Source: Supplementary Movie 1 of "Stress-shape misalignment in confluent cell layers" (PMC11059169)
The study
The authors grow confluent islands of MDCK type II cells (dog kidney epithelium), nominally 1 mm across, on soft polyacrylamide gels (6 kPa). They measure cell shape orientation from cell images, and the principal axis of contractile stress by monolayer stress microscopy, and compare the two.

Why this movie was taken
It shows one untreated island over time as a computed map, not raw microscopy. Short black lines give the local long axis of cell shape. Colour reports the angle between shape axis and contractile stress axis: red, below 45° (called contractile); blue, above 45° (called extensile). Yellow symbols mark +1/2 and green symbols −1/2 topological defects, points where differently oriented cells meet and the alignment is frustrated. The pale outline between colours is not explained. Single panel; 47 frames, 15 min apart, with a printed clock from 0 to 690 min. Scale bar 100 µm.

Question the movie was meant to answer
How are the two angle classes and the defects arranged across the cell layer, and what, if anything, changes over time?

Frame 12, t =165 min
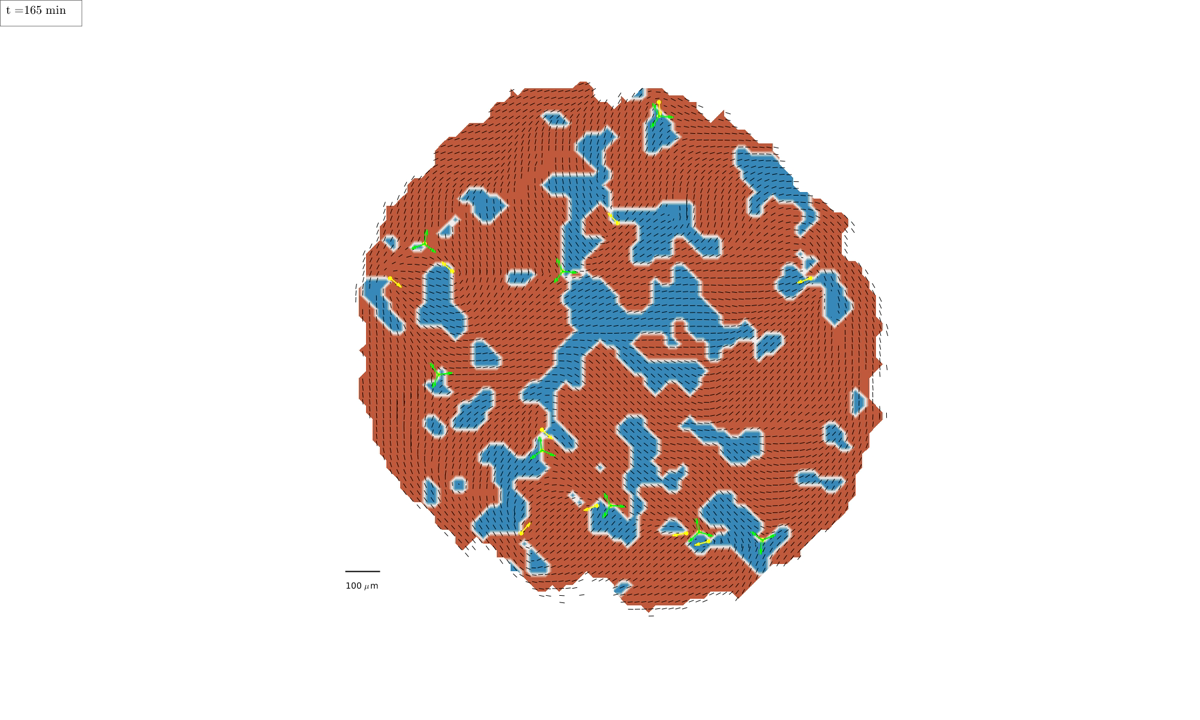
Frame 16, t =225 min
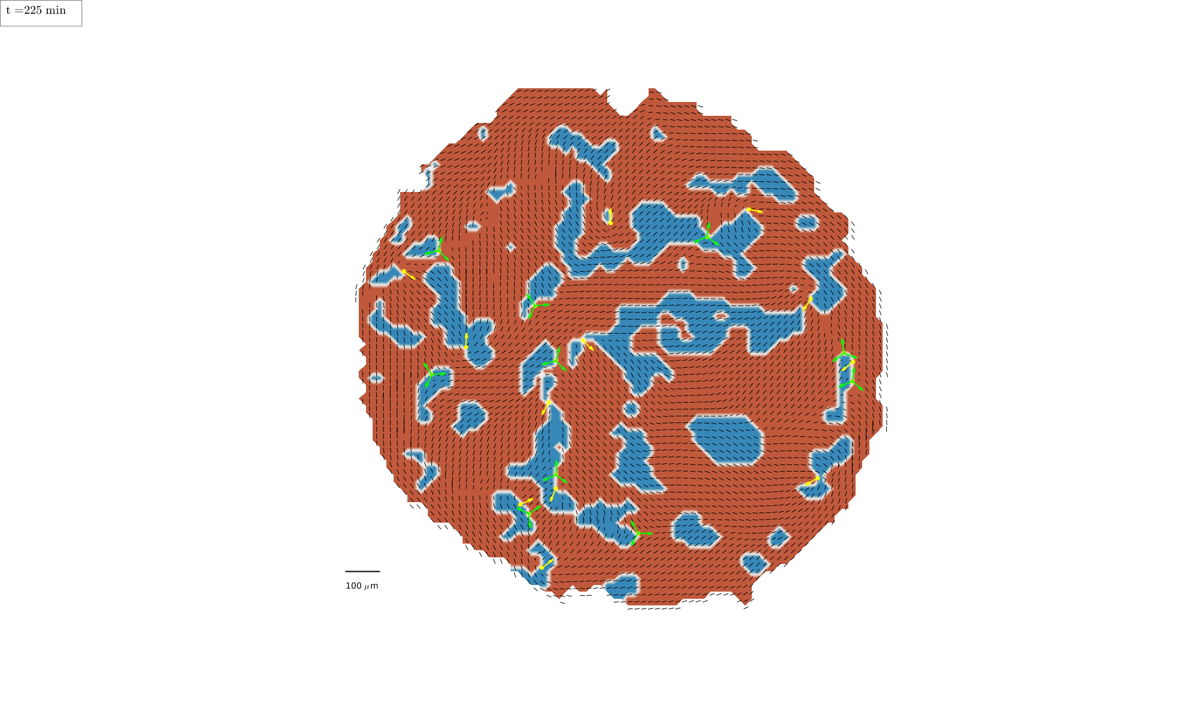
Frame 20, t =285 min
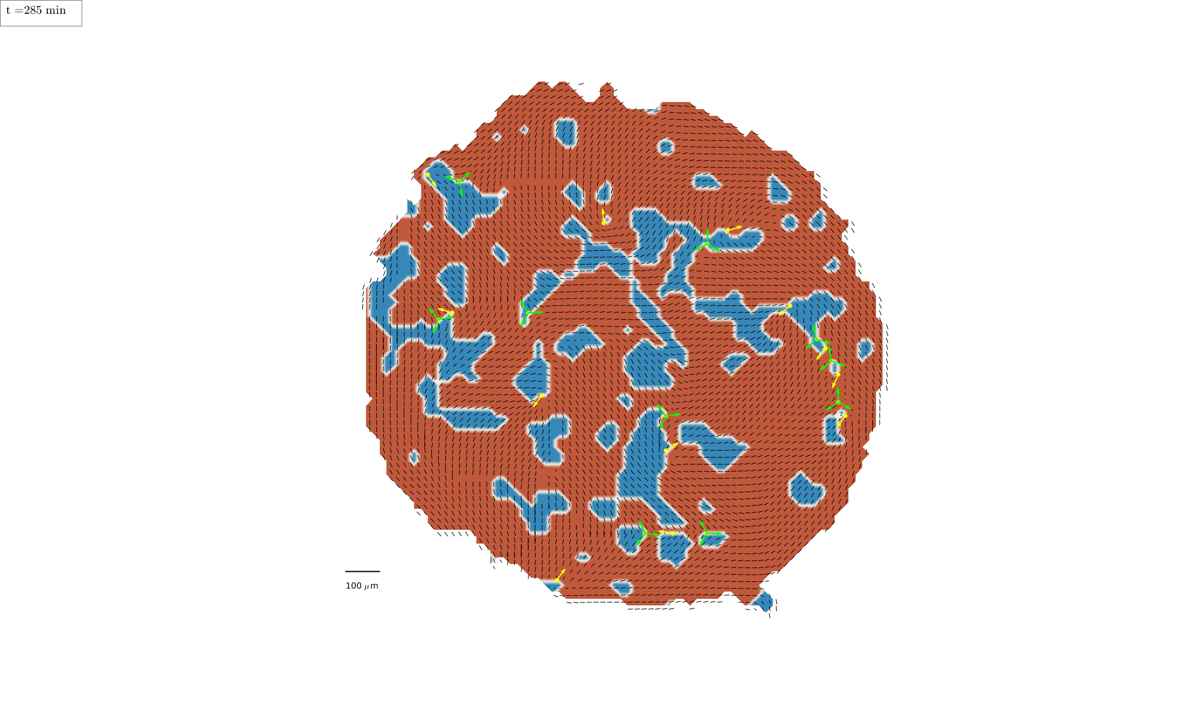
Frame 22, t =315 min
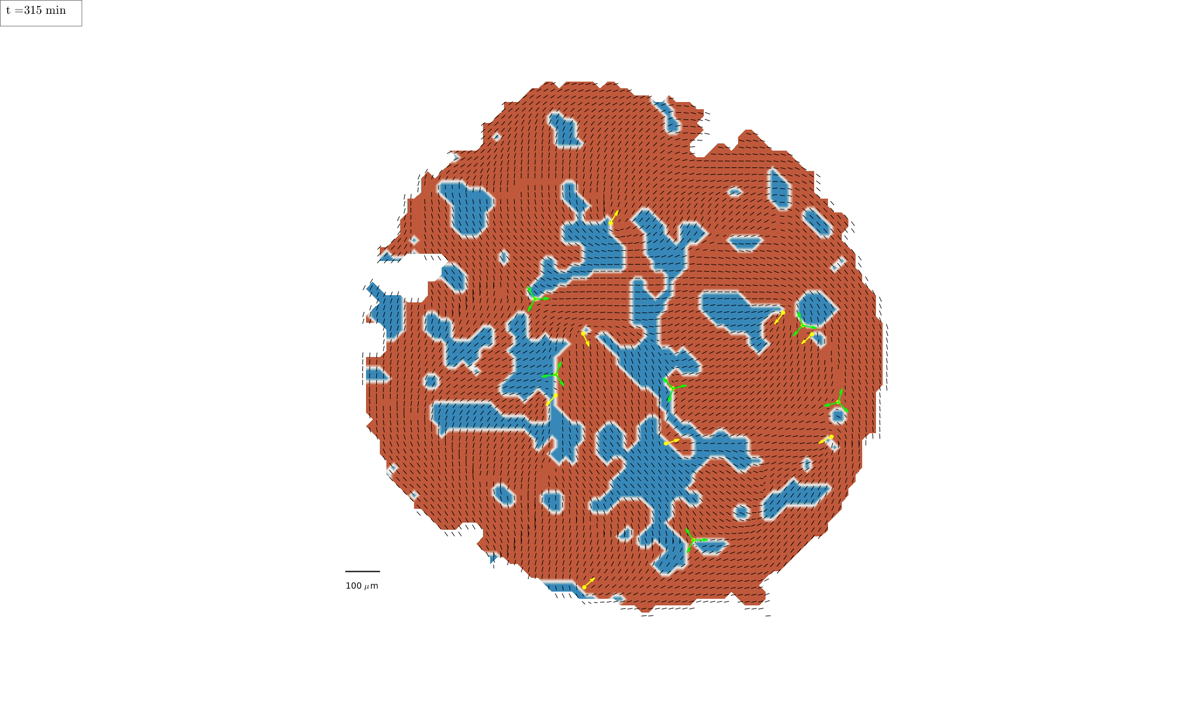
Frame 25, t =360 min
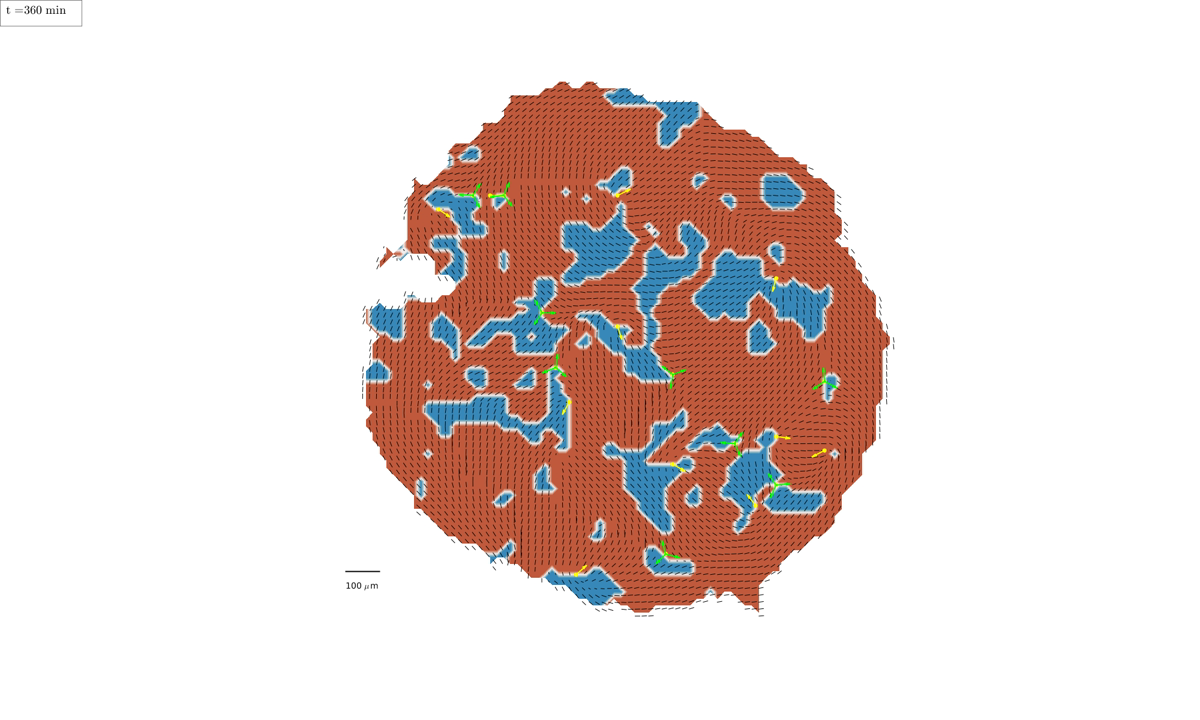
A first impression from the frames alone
One +1/2 defect site near the top stays occupied for about six hours. Seen: in every frame shown between 165 and 525 min, a +1/2 lies near the same spot below the top margin. By eye it wanders only several tens of micrometres, with a slow net drift toward the right. Around it the extensile class changes from a broad arm, to a speck, to small rings and back. The notes mention it only briefly. This sits oddly with the general turnover, where only about a third of defects are found again within 40 µm after 15 min. Known: in active-nematic theory a +1/2 tends to self-propel, while a -1/2 does not. Inference: this +1/2 is pinned, for example by adhesion, crowding or margin alignment, or it moves only as fast as the cells. If so, defects form two populations, long-lived and flickering.

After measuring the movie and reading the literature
One cell-alignment fault stays put six hours
In one island of kidney cells, a comet-shaped fault in cell alignment stayed near one spot for all 25 mapped time points over six hours, longer at one spot than any other fault on that map, but the map cannot show what, if anything, held it there.

First, what could not be tested. Pinning needs cell velocity, density, traction and phase images of this island; none is supplied. Repeatability needs the other ten islands. So the cause is open, and everything below concerns one defect in one island.

What is seen. Where cell alignment is frustrated, a comet-like +1/2 defect is marked. One lies below the top margin in 25 of 25 frames from 165 to 525 min, unseen frames included. Its net drift is 19 px sideways, some 36 um if the island is 1 mm; the movie's own bar would make the island 1.5 mm, so lengths carry up to two-fold doubt.

Is it exceptional? Within a 20 px circle it is present 25 frames running; the next + site reaches 13, the best - site 12, and shuffled time order never exceeds 12. At 28 px it is 26 against 19. At 35 px the excess vanishes. Linking symbols is less kind: the site gives 18 to 26 frames depending on gate and gap, barely above shuffles with a one-frame gap. The longest linked track, 35 frames, is another +1/2 near the bottom, so this site is not the only long-lived one.

Independent check. Winding of the drawn lines gives +1/2 in 25/25 frames on a 70 px loop, and a scan finds the island's longest run here, 34 frames. But a cruder line reader does not reproduce this, a six-hour average from it shows no defect there, and small loops mostly fail.

What it may mean. The simplest account, inferred, is a slow shape texture whose winding persists: shape orientation stays correlated for hours. The arrow points up in 16 of 22 readable frames while net drift is sideways, compatible with pinning, but the defect jumps 42 px at 540 min and moves off. Loss is high after first appearance and lower later, for both signs; flicker plus lasting defects fits, and so do noise pairs and missed links.

A technical caution: a band of missing lines ends near the core where drawn cells are near vertical; I infer interpolation ignoring n = -n, which may jitter the core.

Is it new? The paper draws this defect in Fig. 2c (frames 35-37) without discussing its residence, and reports static defects only in LP-9. Stationary +1/2 defects are known in myoblasts and RPE1. What remains is one measured residence in MDCK: a new case of a known kind, modest interest.

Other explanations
(1) Pinning by adhesion, crowding, matrix or margin: 0.15. Needs velocity, density, traction and phase data, which are not supplied; not run. For: arrow mostly up (16/22) while net drift is sideways. Against: it departs.
(2) Successive different defects at a preferred place: 0.15. Shuffled frames still give runs of 12-19, so places are preferred; two or three plus marks occur within 70 px in 9 of the 31 frames 9-39. Core identity is not decidable.
(3) Interpolation/plotting artefact making or moving the mark: 0.1. A band of missing lines ends near the core where drawn neighbours are near vertical; I infer vector interpolation ignoring n=-n. Methods say fields are linearly interpolated before defect finding (Fig. 5). The authors' code was not run. A fixed image flaw is unlikely, since the mark moves and leaves.
Separate claim, compatible with any of these: two populations, long-lived and flickering. Not established, about 0.3. Loss is 0.49-0.56 after the first frame, then 0.25-0.31, for both signs; missed marks, noise pairs and link errors would do the same. No mixture model was fitted.

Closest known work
Nearest: PMC10019763 (opened): C2C12 myoblasts hold a stationary +1/2 subpopulation (15 immobile defects) beside motile ones, linked to secreted matrix; similar stationary +1/2 defects are reported in RPE1. Same: a +1/2 that does not self-propel. Different: no defects created after confluence there, cells and flow imaged, bilayers follow. Left as new: one measured residence (25 frames) in one MDCK island amid turnover. PMC11059169 (opened): draws this defect, reports stationary ones only in LP-9. PMC4742889 (opened by keyword): friction can order and arrest vortices and defects in theory. PMC8791053 and PMC13469578: openings only.

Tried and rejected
My earlier attribution of the 35-frame track to this site: wrong, withdrawn. First director extraction with wrong lattice phase and NaNs: discarded. Reader A: noisier, against the unbroken charge. Annulus symmetry fit: +1/2 is best at the site in 14, 15, 20 of 25 frames, random 10-24%, other + markers 35-62%; supportive, not decisive. Six-hour-averaged field (reader A) shows no defect at the site, which counts against it, though that average is noisy. Occupancy at 35 px: no excess over shuffles. Cell-velocity and phase overlay tests: cannot be run, no raw images. Eight literature searches gave no MDCK residence time in the titles and openings returned.

